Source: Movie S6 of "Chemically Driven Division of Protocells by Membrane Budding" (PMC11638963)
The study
The authors make cell-free model protocells, vesicles of the fatty-acid-like amphiphile C10 (2-decen-1-yl-succinic acid), and film how they respond to a chemical fuel, the carbodiimide EDC. EDC converts C10 into an oily anhydride, which water hydrolyses back to C10. No living cells are present.

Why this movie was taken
It follows multilamellar vesicles loaded with fluorescently labelled DNA (1.5 µM) after adding 10 mM EDC. Standard conditions in the paper are 65 mM C10 in 200 mM MES buffer, pH about 4.9. Confocal microscopy, single panel, two colours overlaid. Nile Red stains the membranes and is brighter in oily phases than in bilayers (2 µM in the movie list, 20 µM in the figure legend). Red is presumably Nile Red and green the DNA; the colours are not stated. The printed clock runs from 3.04 to 17.08 min, apparently time after EDC addition. The scale bar length is not given.

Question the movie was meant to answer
What happens to a loaded vesicle after fuel is added, and where is the labelled DNA over time?

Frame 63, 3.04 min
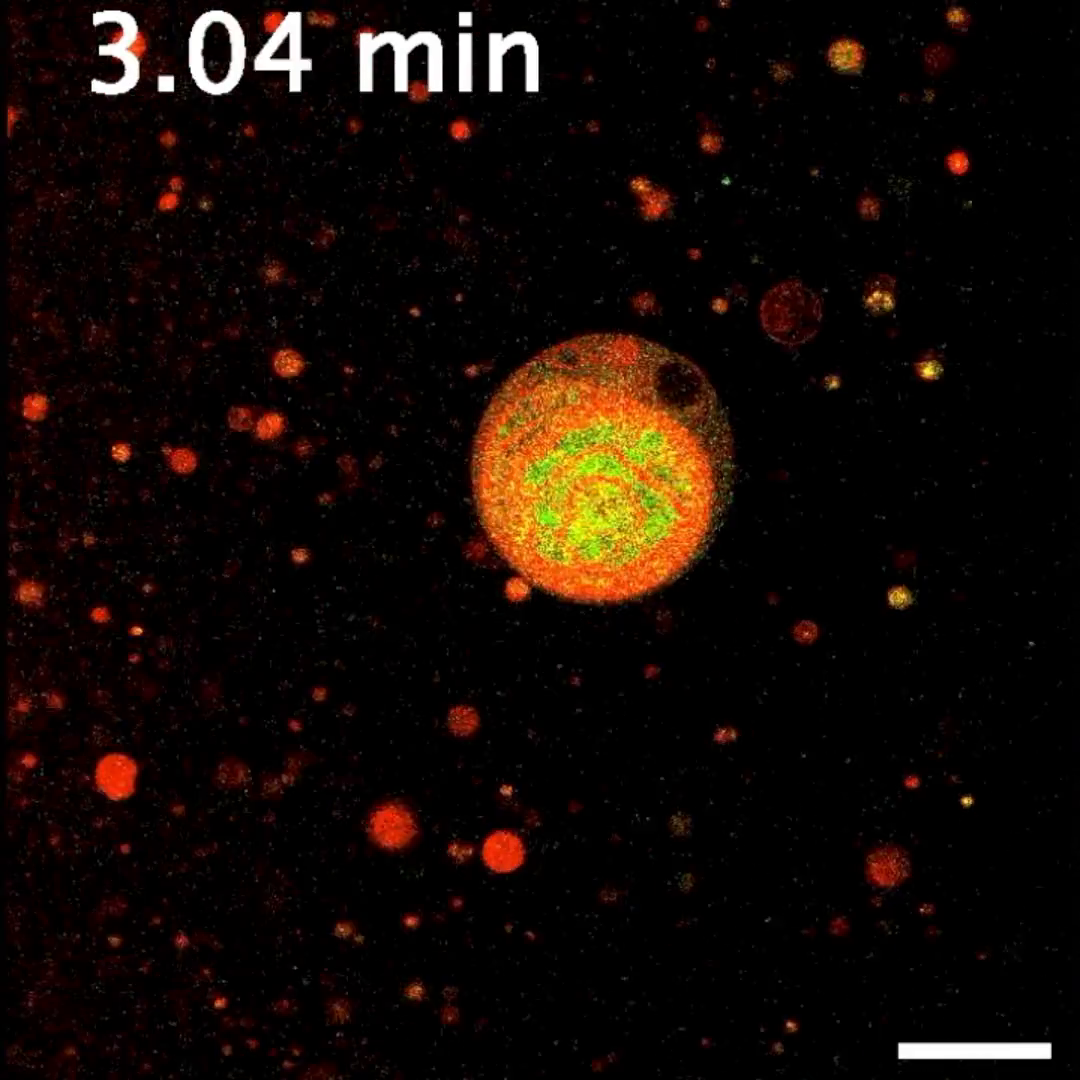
The vesicle is a passive compartment whose building block is now being converted chemically. Near pH 4.9, C10 should be partly deprotonated, and such amphiphiles pack into bilayers; here many bilayers are nested with water between them. DNA, a large polyanion, should cross these membranes poorly and stay out of oil, so it belongs in the water layers. EDC turns C10's charged diacid headgroup into an uncharged anhydride, removing membrane material and making oil until water hydrolyses it back. The experiment asks whether the compartment survives that cycle and keeps its DNA.

About three minutes after fuel, the large vesicle is still intact and loaded. DNA fills pockets in its core, separated by curved Nile Red-stained lamellae, while little DNA signal lies outside. The thick outer shell carries both labels, probably tightly stacked bilayers with water layers too thin to resolve. One side holds a paler cap and a round compartment nearly free of both labels, likely water without DNA. Around it, a thin-walled vesicle appears nearly empty, and some small bodies carry DNA. Others are evenly filled with bright Nile Red, which could be early anhydride droplets or dense small vesicles; without a pre-fuel frame, I cannot tell which.

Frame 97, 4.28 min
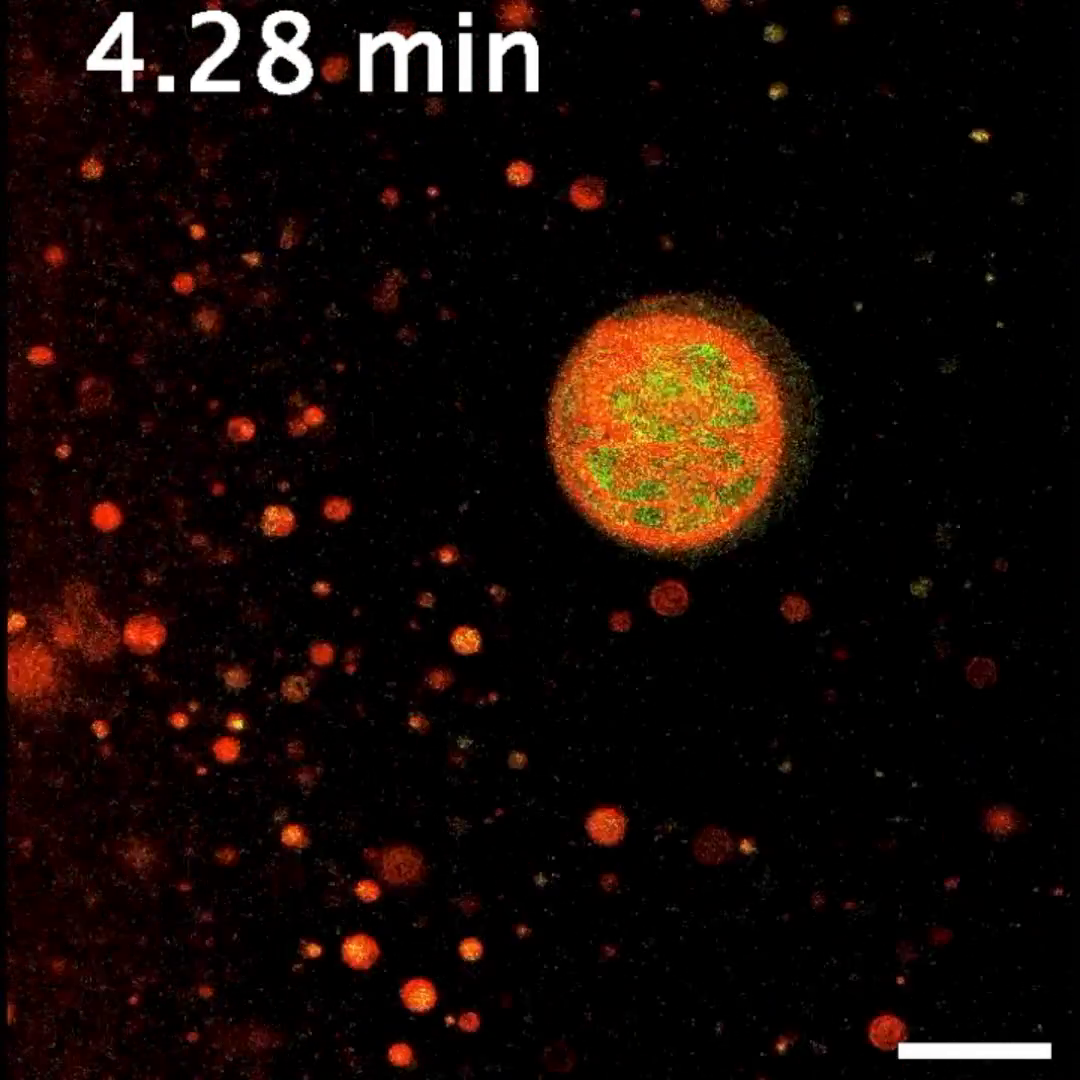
The vesicle keeps its cargo through this minute of fuelled chemistry: it stays round and about the same size, and the surrounding water gains no clear DNA signal. The membrane stack has therefore not ruptured, although a slow leak diluted into the bath could go unseen.

The main visible change is that the whole body turns. The pale cap and its nearly empty compartment swing around the rim together before the compartment leaves view, probably rotating out of the optical section. At one point a thin Nile Red-stained rim bounds the compartment, supporting a membrane-enclosed water space rather than a hole in the stack. Beside it, near 3.6 min, another thin membrane encloses a lens-shaped space that does carry DNA. The outer water is therefore already divided into compartments with unequal cargo.

The DNA pockets in the core now sit between flatter, roughly parallel lamellae and look somewhat dimmer. Because a turning body presents a new slice each time, this need not mean remodelling or DNA loss; bleaching or focus could also contribute. Anhydride is probably accumulating, but no distinct oil droplet is recognisable inside the vesicle yet. The small Nile Red-rich bodies drift through, so they cannot be followed as a growing population.

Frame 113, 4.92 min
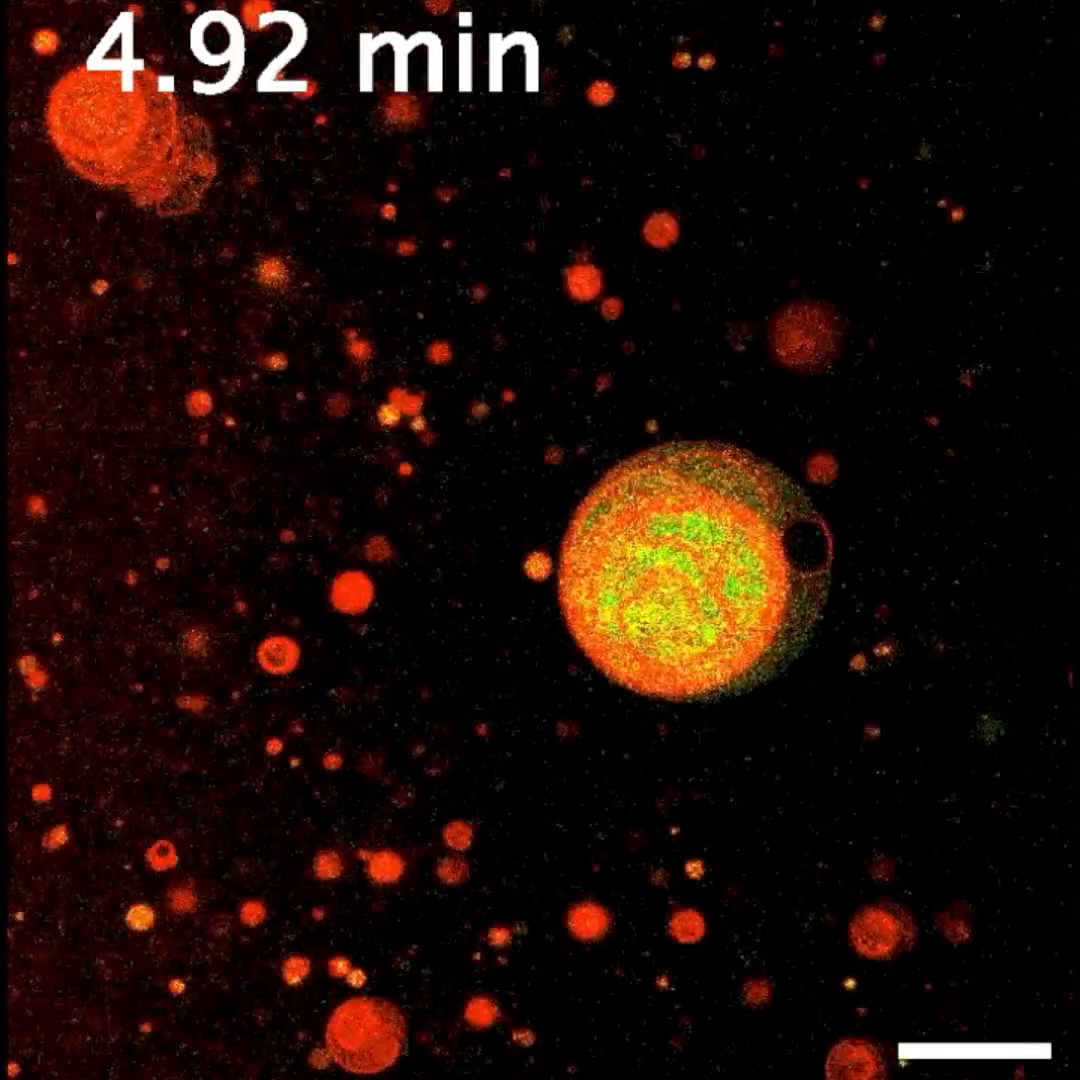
The loaded vesicle still holds its DNA about five minutes after fuel, and its overall size is nearly unchanged. DNA-rich patches are bright again, now between concentric lamellae around an off-centre core, so the dimming I noted earlier was probably mostly the optical slice or focus rather than loss. The shift from flat to curved layers within seconds also fits a turning body better than chemical rebuilding, though internal rearrangement isn't excluded.

The pale cap becomes easier to interpret: a thin outer membrane appears to enclose the dense stack off-centre, leaving a crescent of water with weaker DNA signal. A nearly empty compartment sits at its edge again, perhaps the earlier one rotating back. Its dark interior argues against oil, which Nile Red should brighten.

A nested neighbour that drifted in shows little DNA signal, suggesting uneven loading. Some small bodies have dark centres, so at least these look like vesicles; the evenly filled ones remain ambiguous. Anhydride is probably forming, but the large vesicle still shows no recognisable oil droplet.

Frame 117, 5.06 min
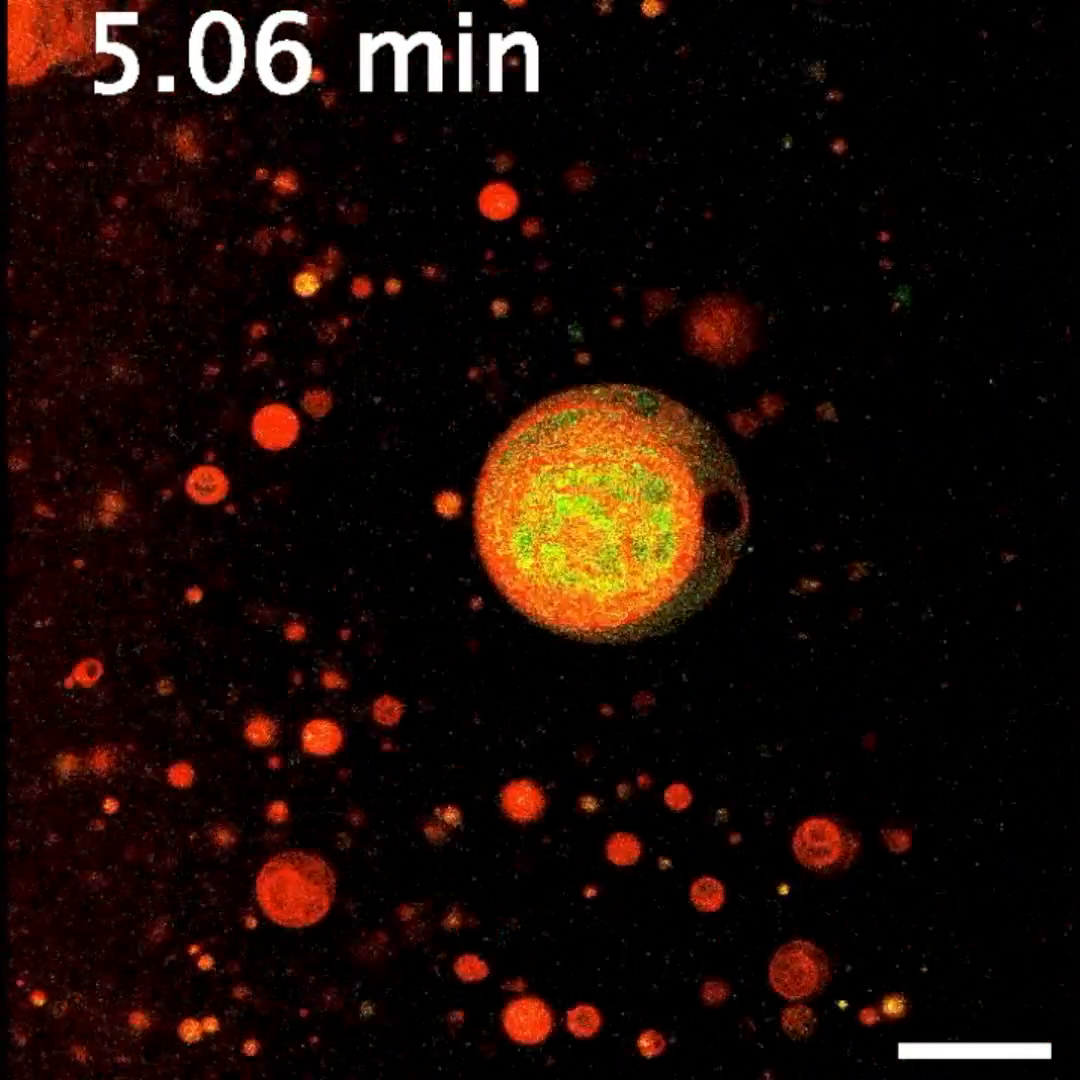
The loaded vesicle shows no chemical breakdown over these eight seconds. It keeps its size, its off-centre membrane stack and its concentric DNA-rich layers, and the bath outside gains no visible DNA signal. Loss of C10 to anhydride has therefore not yet visibly opened the compartment.

Flow dominates the movement. The vesicle and its neighbours are carried the same general way but at different speeds, with bodies on one flank of the vesicle outpacing those on the other. Such shear should roll a free sphere, and the nearly empty compartment does shift slightly around the rim in the expected direction. Flow is therefore a likely cause of the turning noted earlier, with no need for fuel-driven motion.

The compartment stays wedged between stack and outer membrane, dark to both labels, as expected for water without DNA. DNA-rich patches now show more clearly among the outer lamellae too, so that shell is not uniformly tight; a slightly different slice could reveal them. No oil droplet is recognisable inside.

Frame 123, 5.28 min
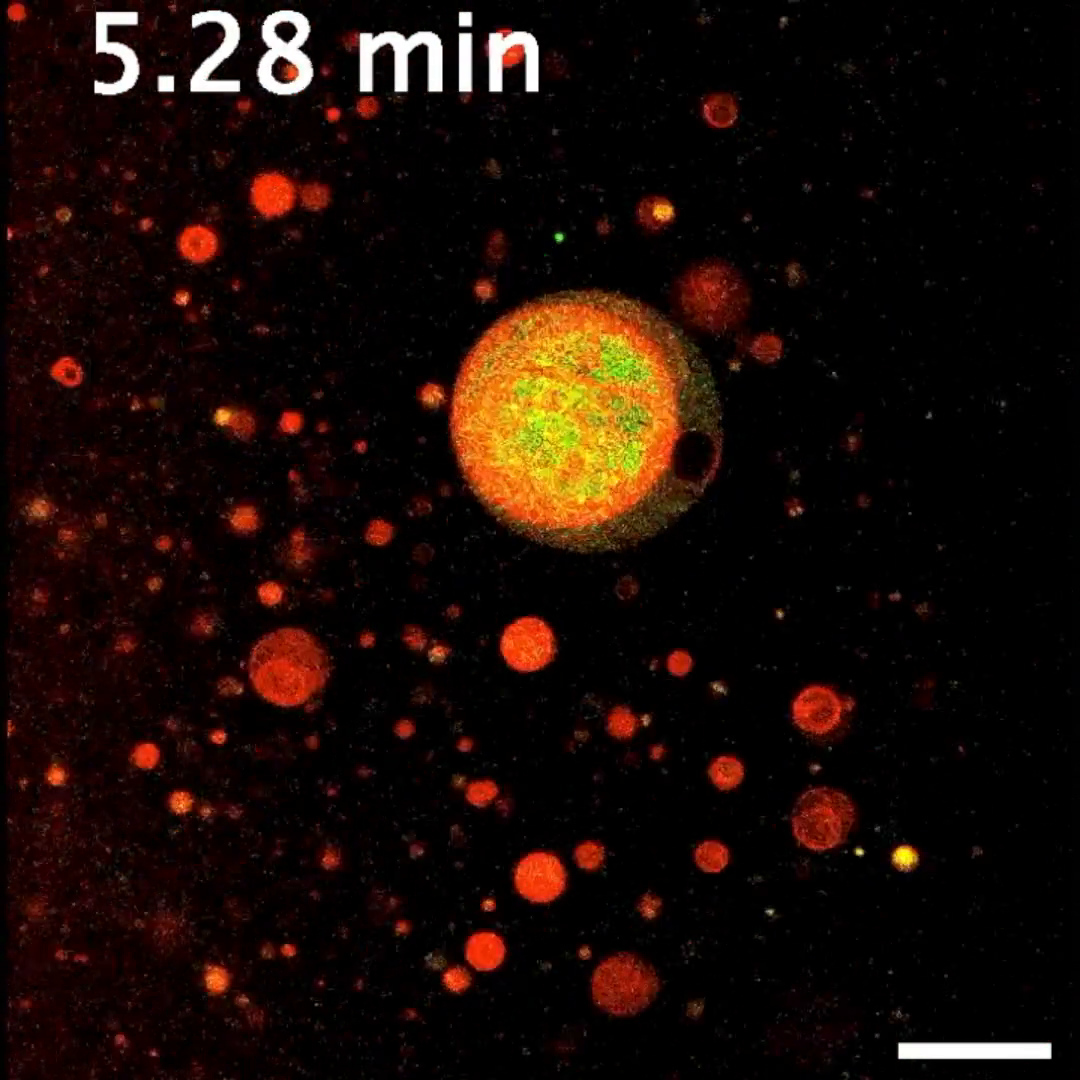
The loaded vesicle still shows no rupture or DNA escape, and flow remains the main cause of what changes over these 13 seconds. The nearly empty compartment travels about 15–20° further around the rim. This is the direction expected if faster flow on the opposite flank rolls the vesicle, which strengthens the shear explanation.

Inside, the concentric layers give way to irregular DNA-rich patches crossed by an oblique lamella, and the DNA patches in the outer shell fade. In-plane rotation alone would not produce this, so the vesicle is probably also tilting or changing height. Rearrangement by anhydride chemistry remains possible. The bath shows no spreading DNA signal. A compact DNA-bright speck now lies nearby, possibly an aggregate that drifted in; nothing shows it leaving the vesicle.

Some evenly filled Nile Red-rich bodies can be followed here: one looks wider, another does not, so focus could explain the difference and oil growth is unproven.

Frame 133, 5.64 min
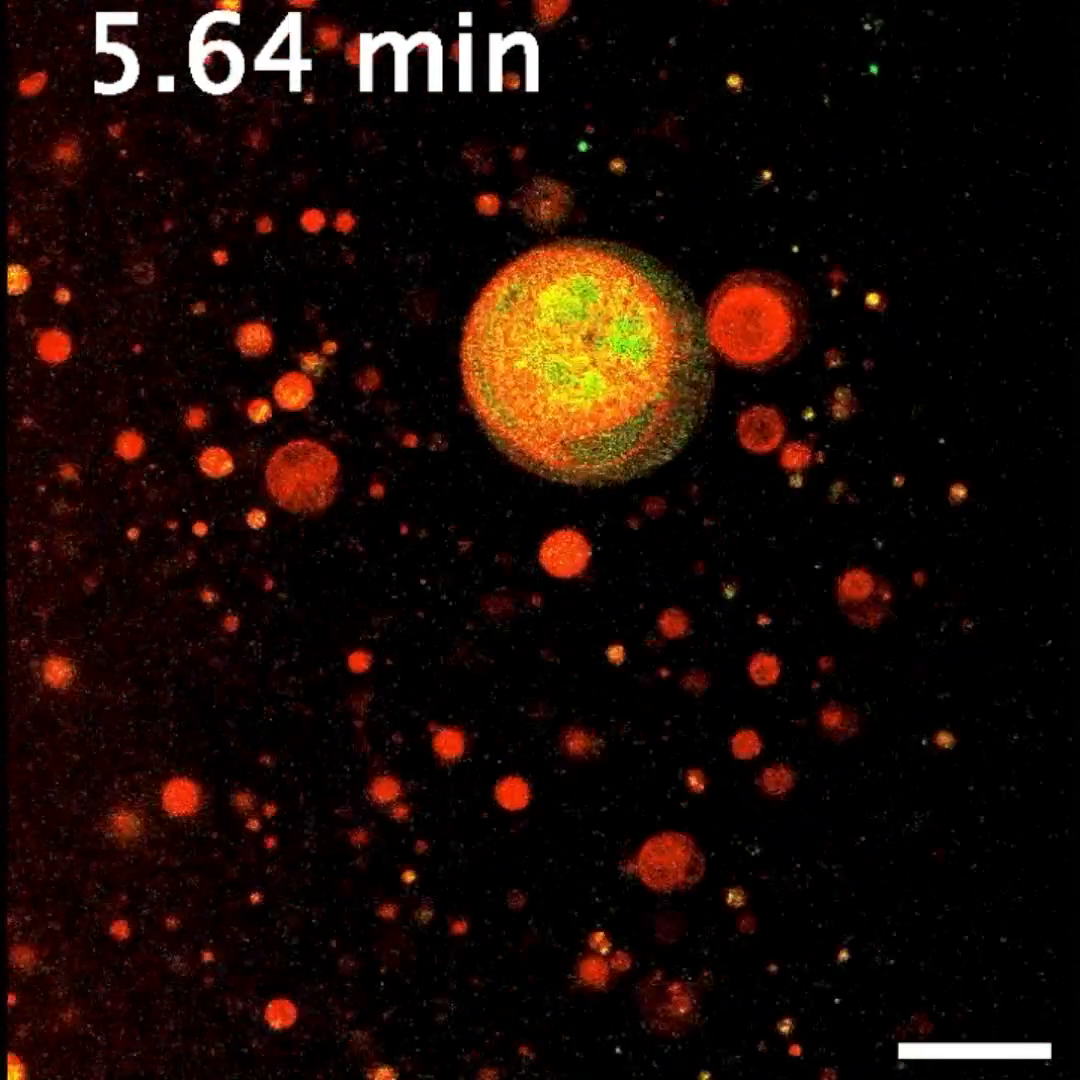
The loaded vesicle stays closed and keeps its DNA over these 22 seconds, and it shows again that its outer water is subdivided. A thin Nile Red-stained membrane bounds a lens-shaped space between the stack and the outer membrane, much like the one in the pale cap near 3.6 min. Unlike the nearly empty compartment, this space carries DNA signal, so adjoining water spaces within one vesicle hold different amounts of DNA. Because such a space was present early, it more likely turned into the slice than newly peeled away as anhydride formed.

The nearly empty compartment creeps about 10° further around the rim, then vanishes within about four seconds. This is probably not bursting: at the same moment the stack's cross-section narrows by about 5%, several neighbours disappear or appear, and a nested neighbour loses its distinct inner body. A shift in optical height explains all of these together. It also warns that an off-centre cut can make a nested vesicle look evenly filled, like oil. No DNA spreads into the bath.

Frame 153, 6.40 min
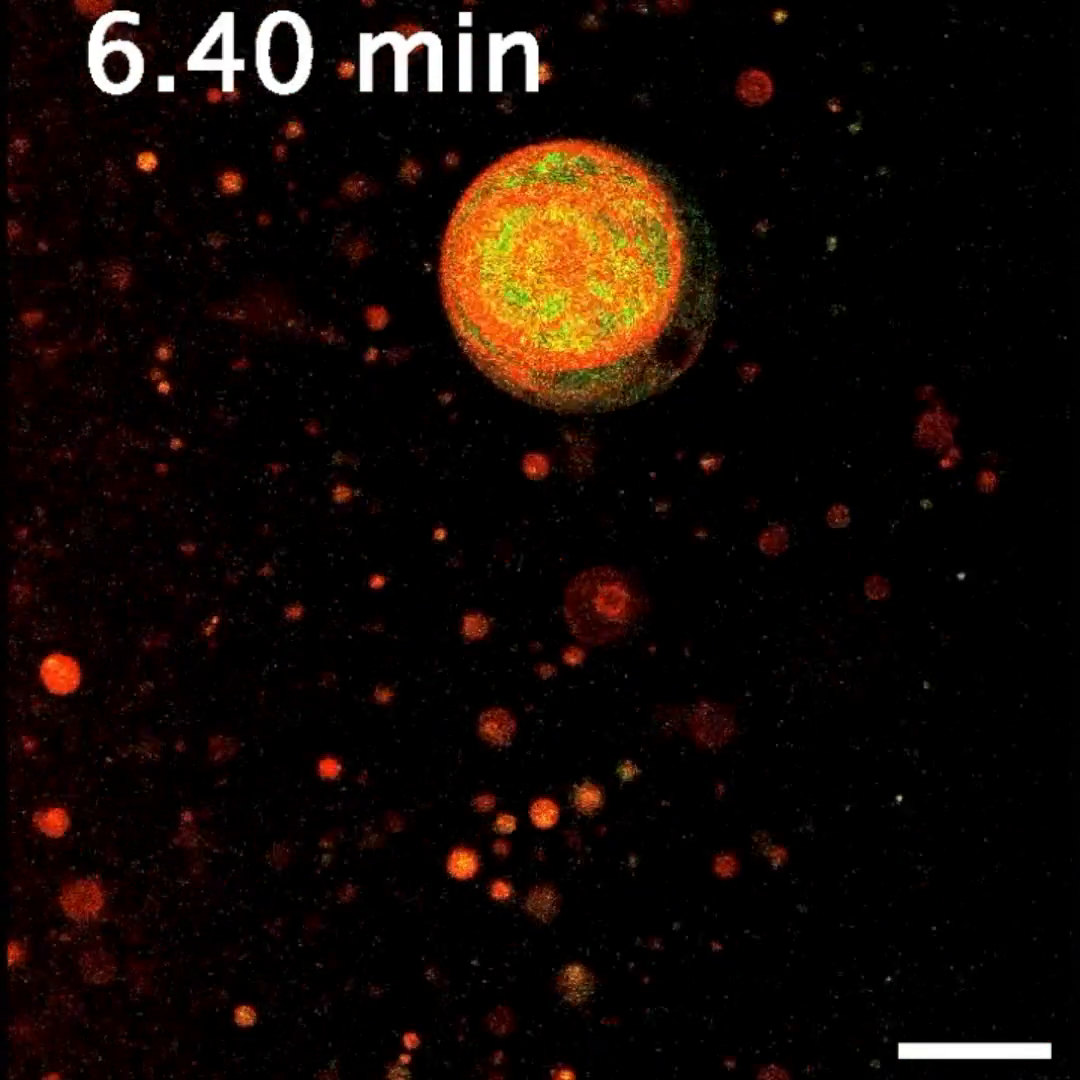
The loaded vesicle survives past six minutes of fuelled chemistry, and its nearly empty compartment did not burst. The compartment returns in the crescent, bounded by a thin Nile Red-stained membrane, blinks out once and comes back. When it is missing, the vesicle's cross-section is smaller and a bright neighbour is sharp; when it returns, the section widens and that neighbour fades. Shifting optical height explains this, and the roughly 9% net widening, better than swelling.

The compartment keeps nearly the same place on the rim, so in-plane rolling has slowed. Even so, the few broad DNA pockets give way to many smaller patches ringing a Nile Red-rich centre. Much of this is probably a deeper slice through nested layers, though slow rearrangement as C10 turns to anhydride could contribute. The centre is patchy, unlike a smooth oil droplet. DNA shows no spread into the bath, and the sparser surroundings reflect drift and focus, so they do not show that bodies dissolved.

